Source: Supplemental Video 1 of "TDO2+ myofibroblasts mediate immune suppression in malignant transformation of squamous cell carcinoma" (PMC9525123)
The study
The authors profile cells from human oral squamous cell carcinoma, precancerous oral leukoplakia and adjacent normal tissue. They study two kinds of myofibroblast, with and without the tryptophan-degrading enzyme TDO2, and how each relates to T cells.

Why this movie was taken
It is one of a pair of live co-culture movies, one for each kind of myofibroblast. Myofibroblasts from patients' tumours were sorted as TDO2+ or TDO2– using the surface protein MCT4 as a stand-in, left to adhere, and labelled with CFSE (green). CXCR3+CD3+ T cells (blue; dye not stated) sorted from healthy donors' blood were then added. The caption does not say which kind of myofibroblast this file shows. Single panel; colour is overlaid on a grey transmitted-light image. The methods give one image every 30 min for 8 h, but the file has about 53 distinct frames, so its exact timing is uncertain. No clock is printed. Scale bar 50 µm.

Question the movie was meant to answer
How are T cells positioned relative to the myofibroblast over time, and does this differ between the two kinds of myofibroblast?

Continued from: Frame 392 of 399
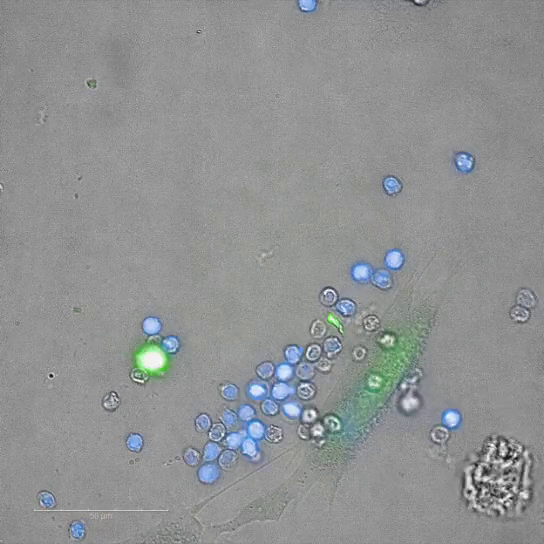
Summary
A tumour myofibroblast shares a dish with blood T cells, which gather beside it while it contracts and moves. The file holds 17 distinct images, which fits one every 30 min for 8 h, so hours below assume that. At frame 1 (0 h), eight T cells sat beside a long, spread myofibroblast. By frame 100 (2 h), about 18 formed a band along its tail, and by frames 246–295 (5–6 h) about 35 lined the tail and body flank. Most stayed round and a few micrometres away, so chemokine guidance, T-cell contacts, settling or flow may all contribute. Between frames 100 and 222 the band moved back and forth by about 12–25 µm per image, at first in step with tail shape. Later it often moved independently, so mechanical carrying is at most a partial explanation.

From about frame 222 to 392, the myofibroblast retracted its ruffled end, then shifted its body tailward, probably by actomyosin contraction. Attached T cells rode with it, having lost their dye, while most of the band stayed put. Meanwhile, a small CFSE-labelled cell kept T cells firmly attached.

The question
The movie answers the first half partly: T cells increasingly accumulate near this myofibroblast, overwhelmingly along one flank, and remain there without extensive contact (frames 1, 100, 222, 295). At frame 392, the myofibroblast's own translocation alters its distance from them, so proximity does not always mean T-cell approach. Directed chemotaxis is not shown: 30 min between images leaves individual paths mostly untraceable, and clear crawling shapes are rare.

For the second half, the companion movie differs. Its field holds at most about 16 labelled T cells, small groups come and go, and few or none remain by the end; only two cells ride the myofibroblast throughout its later retraction. This is one field of each kind, and neither file states the type. A later paper reports that TDO2+ myofibroblasts in oral carcinoma attract T cells through CXCL9/10/11 and CXCR3 (PMC12955909). The gathering here would fit that type, but CFSE reports neither chemokines nor TDO2, so this remains an inference.

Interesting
1. *One-sided gathering.* T cells nearly all occupy one flank, despite later visitors opposite. A patch of matrix-bound chemokine, or flow, could explain this. The pattern is clear; its cause is uncertain. Rotating the dish, adding inert beads, blocking CXCR3 and staining matrix and chemokines would separate these explanations.

2. *Different adhesion to two CFSE-labelled cells.* About three T cells stay on the small round cell from frame 222, keeping their order as it rolls by frame 392, whereas the spread myofibroblast holds few of its many neighbours. The round cell may be stressed or dying and more adhesive. I am fairly sure of the attachment, not the reason. Viability dyes, ICAM-1 staining and LFA-1 blockade could test it.

3. *T cells that lose their dye.* Three T cells clinging to the ruffled end fade from full labelling at frames 75–100 to almost none by frames 246–295, while free T cells keep theirs, so bleaching is unlikely. Dye signal meanwhile appears over the myofibroblast. Leakage from dying T cells, with some uptake by the myofibroblast, would fit. A lone T cell and one on the round cell also fade, and both riders in the companion movie do, so neither contact with this myofibroblast nor its type is required. The fading is clear; death is not shown. Annexin V, CD3 staining and T-cell-only controls, with and without TDO2 inhibition in co-culture, would help.

